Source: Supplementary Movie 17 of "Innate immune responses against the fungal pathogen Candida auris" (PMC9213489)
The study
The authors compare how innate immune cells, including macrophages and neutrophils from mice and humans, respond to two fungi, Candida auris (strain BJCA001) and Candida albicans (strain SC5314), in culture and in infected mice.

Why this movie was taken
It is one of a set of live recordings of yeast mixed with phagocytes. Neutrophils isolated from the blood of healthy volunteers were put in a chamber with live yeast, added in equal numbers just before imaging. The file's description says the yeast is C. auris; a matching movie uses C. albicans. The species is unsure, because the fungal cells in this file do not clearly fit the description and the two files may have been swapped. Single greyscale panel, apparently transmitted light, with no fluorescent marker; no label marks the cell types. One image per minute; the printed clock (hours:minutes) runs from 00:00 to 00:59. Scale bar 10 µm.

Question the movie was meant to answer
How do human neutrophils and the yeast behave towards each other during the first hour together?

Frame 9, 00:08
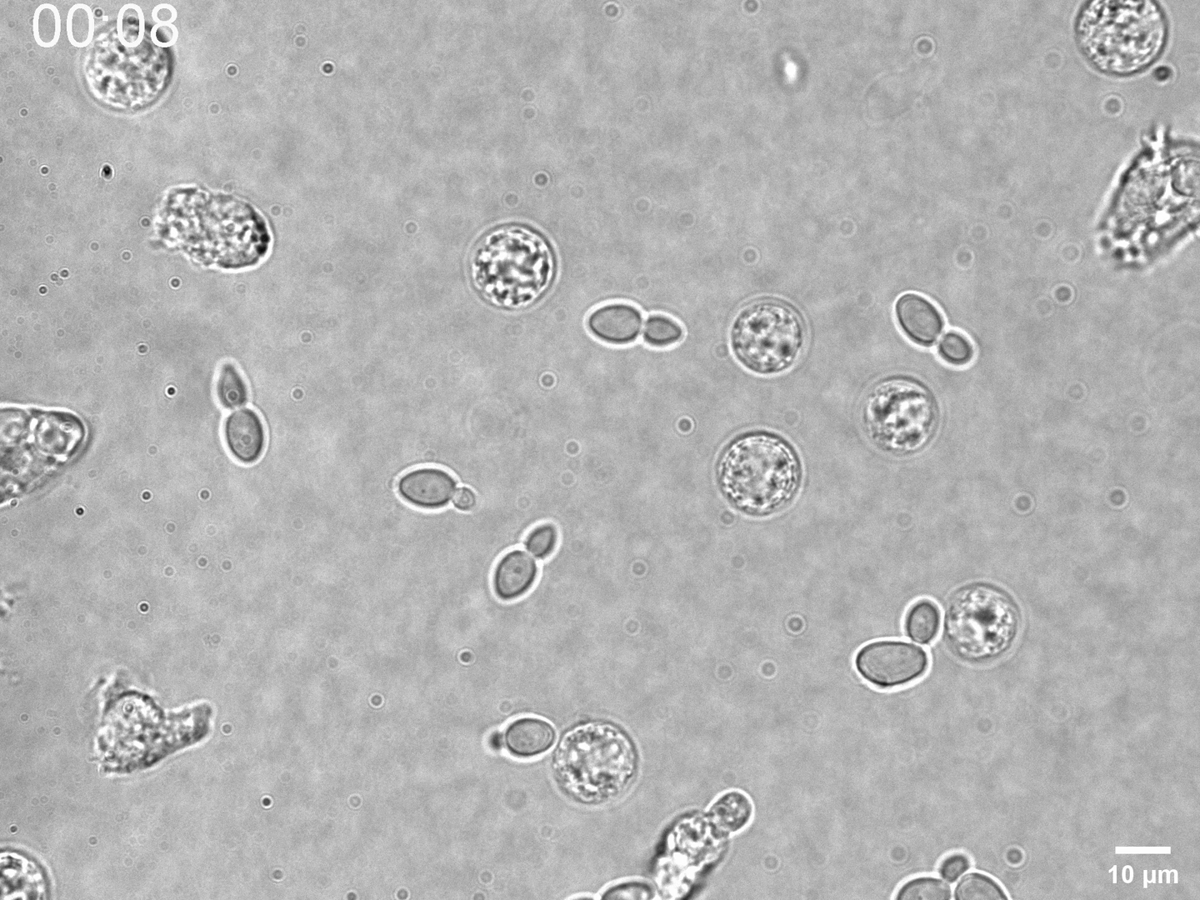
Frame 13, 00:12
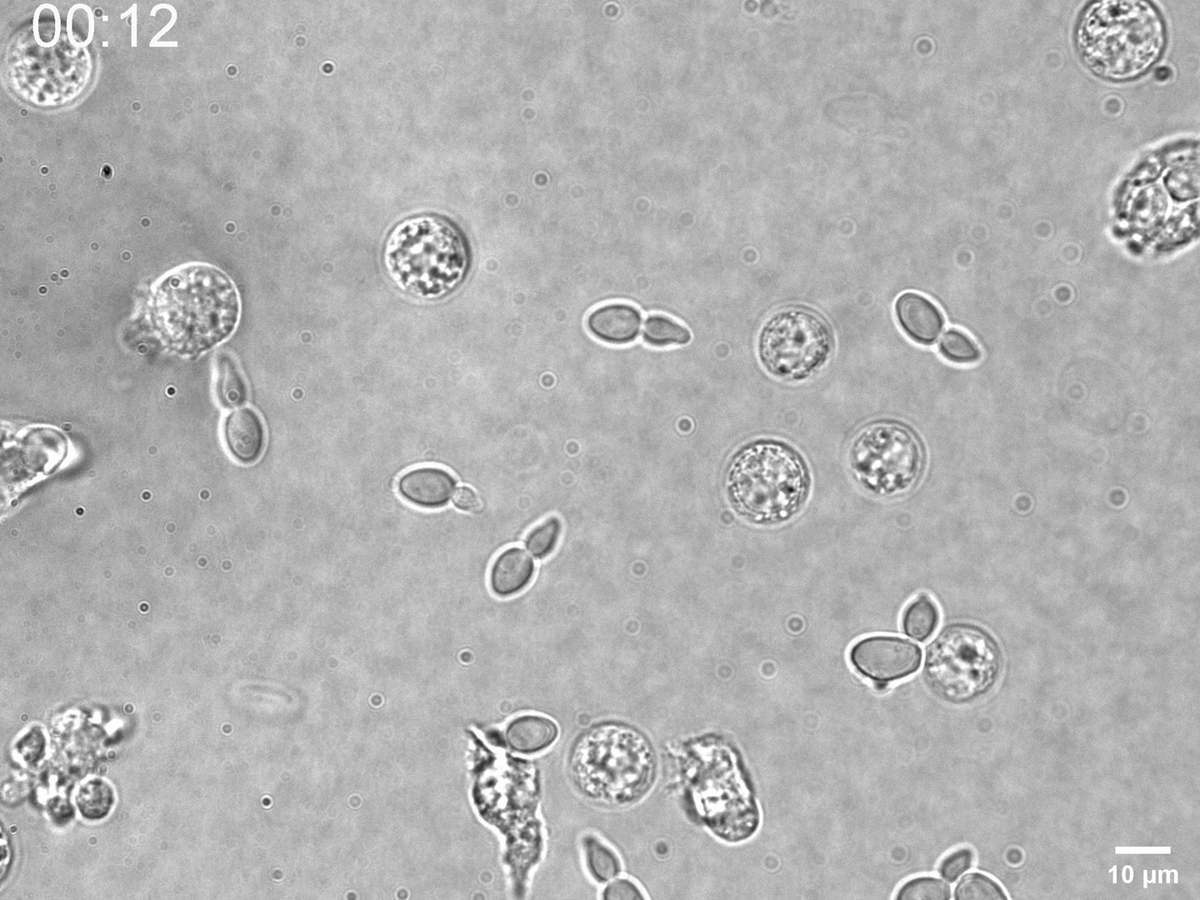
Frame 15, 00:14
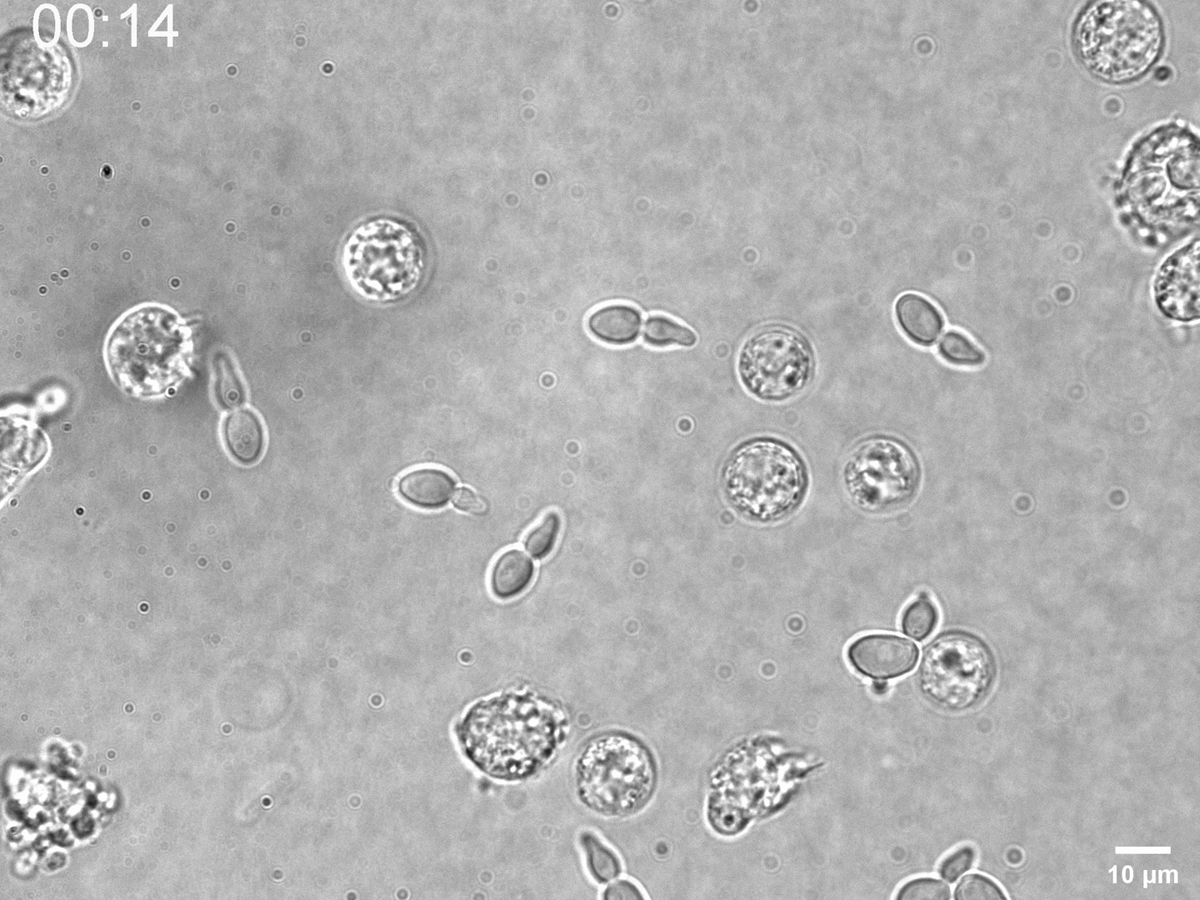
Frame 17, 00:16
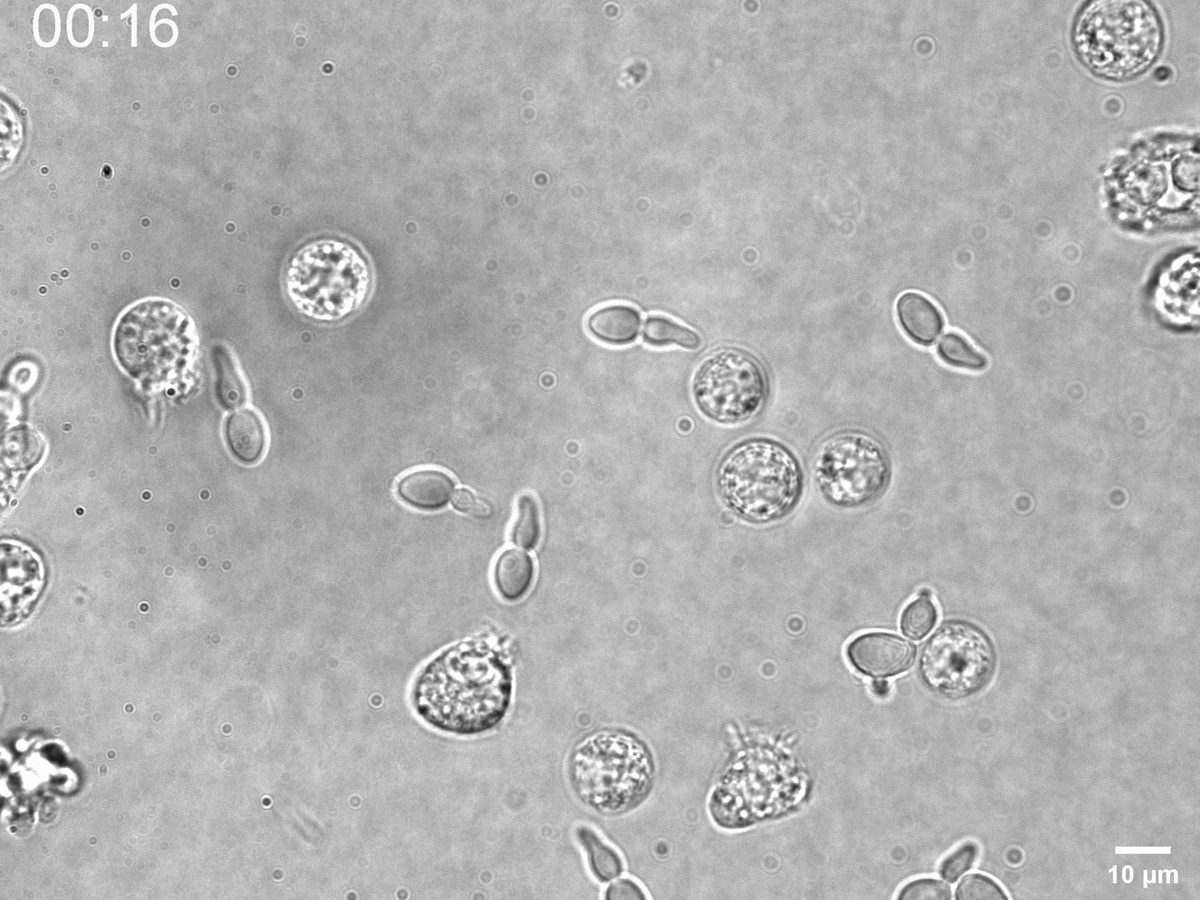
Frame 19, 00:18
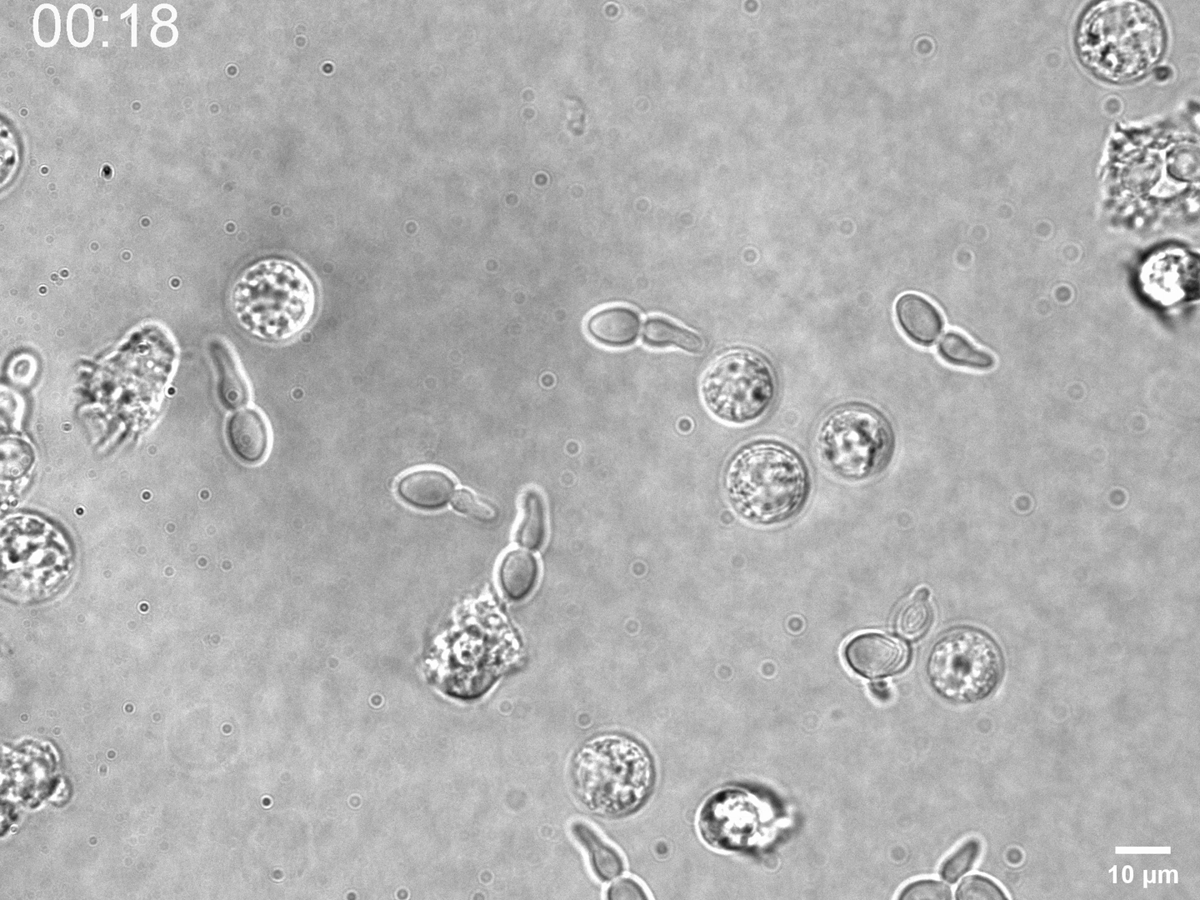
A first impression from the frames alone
Every trackable uncaptured yeast filaments, which contradicts the described species. Buds already present taper from about 00:08 and continue as narrow tubes through 00:59. Nearly simultaneous conversion, within minutes of the start and at different bud sizes, points to a common environmental trigger such as warmth or serum acting on cells at different cell-cycle stages. Rapid filamentation is a standard trait of C. albicans and is not expected of ordinary C. auris under such conditions. A file swap is the simplest reading; an unusual C. auris response is far less likely but would be notable. The neutrophil behaviour would then be assigned to the wrong fungus.

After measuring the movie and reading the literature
Movie's filament-forming yeast is the other species, mislabelled
Four of four free yeast units that stay in view grow filaments, and the paper's own figure prints these same frames as Candida albicans, so the movie caption naming C. auris appears to be swapped with its partner.

No strain record or sequence could be checked, so the species rests on matching the movie to the paper's figures and on known biology. On that basis the first reader's main reading holds.

The fungi begin as ovals with round buds. Between about 6 and 16 minutes the buds sharpen and draw out into narrow tubes. Four of four free units that stay in view for the hour do this, and three more begin before neutrophils take them. The lower-right unit grows from 13 to 37 µm, mother to tip; the upper-centre bud-plus-tube reaches about 33 µm, read by eye.

Several results narrow the claim. Onset is spread over ten minutes. Two of the four first tubes stop extending, near 30-34 and 39 minutes, one as its mother puts out a second tube. One yeast was engulfed too early to judge, and one at the left edge, beside or inside a phagocyte, keeps a round bud. Automatic tracing failed wherever neutrophils touched the cells. In-focus tube walls in three units exclude a focus artefact, and no frames repeat.

The companion file, captioned C. albicans, shows only oval budding in the frames examined. In the mouse-neutrophil and human-macrophage pairs, too, the file captioned C. auris filaments and its partner does not. That makes six of six movies viewed, counting this one; the mouse macrophage pair was not checked.

The paper's own figure is the strongest evidence. Supplementary Fig. 6g prints this movie's frames, filaments included, as SC5314, the C. albicans strain, and the companion's frames as BJCA001, C. auris: four of four panels oppose the captions. Fig. 6a agrees for macrophages. In Fig. 2i the C. auris row matches by field, and the other row only by its filaments.

Biology sides with the figures. Cells were at 37 °C in 2% serum. The same C. auris strain did not filament with serum at 25 or 37 °C; its filaments followed mouse passage and days of culture. A reviewer noted that SC5314 rapidly becomes hyphal in these assays. The trigger itself is untested, since no movie of yeast alone was available.

A viewer trusting the captions would credit the neutrophils' behaviour to the wrong fungus; the printed snapshots carry the right names. Nothing new about C. auris remains. What is left is ordinary C. albicans germination and a captioning error that neither the passages read nor one search for a correction mentions.

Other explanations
1. Captions right, C. auris BJCA001 filaments within minutes (about 0.01). For: BJCA001 has a filamentous form. Against: no filaments with serum, GlcNAc or CO2 at 25 or 37 °C; the form follows mouse passage and days of culture. Fig. 6g and two further movie pairs would also have to be wrong, with SC5314 staying yeast in three movies.
2. Strains mixed up at the bench, or figure and movies both unreliable (about 0.02). Not excluded without records. Against: three pairs divide consistently by shape, and the figure agrees with known biology.
3. Pseudohyphae rather than germ tubes: first tubes arise from existing buds and keep a basal constriction, so the form is mixed; B's second tube comes straight from the mother. Septa and nuclei were not imaged. This does not alter the species call.
4. Focus or tilt artefact: rejected for B, C and D (in-focus walls).
5. Neutrophils as trigger: untested. Cells without early visible contact convert in the same window, but soluble signals are not excluded.

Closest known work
Nearest: PMC9213489 (source, opened): the same frames printed as C. albicans SC5314. Left as new: only the note that movie captions contradict the figures.
PMC6258701 (opened): same two strains; C. auris does not filament with serum, GlcNAc or CO2 at 25 or 37 °C, filaments follow mouse passage; C. albicans was induced in 10% serum at 37 °C. No phagocytes, no minute-scale imaging.
PMC6106086 (opened): human neutrophils with both species, one image per minute; 50% of neutrophils associate with C. albicans and 15% with C. auris at 1 h. No label question.
PMC7440844 (abstract only): SC5314 strongly activates neutrophils, tied to hyphal formation.
PMC7067593 (abstract only): C. auris filaments after DNA damage, not a stated condition here.

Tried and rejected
Automatic tracing by thresholding: useful for D and most of B, unreliable for A and C. Swap of this pair only: rejected, two further pairs also look reversed. Focus and repeated-frame artefacts: rejected. Widening the claim to all yeast in view: rejected because of the left-edge and early-engulfed cells. Whether the published counts used the right species could not be tested; the printed snapshots do.

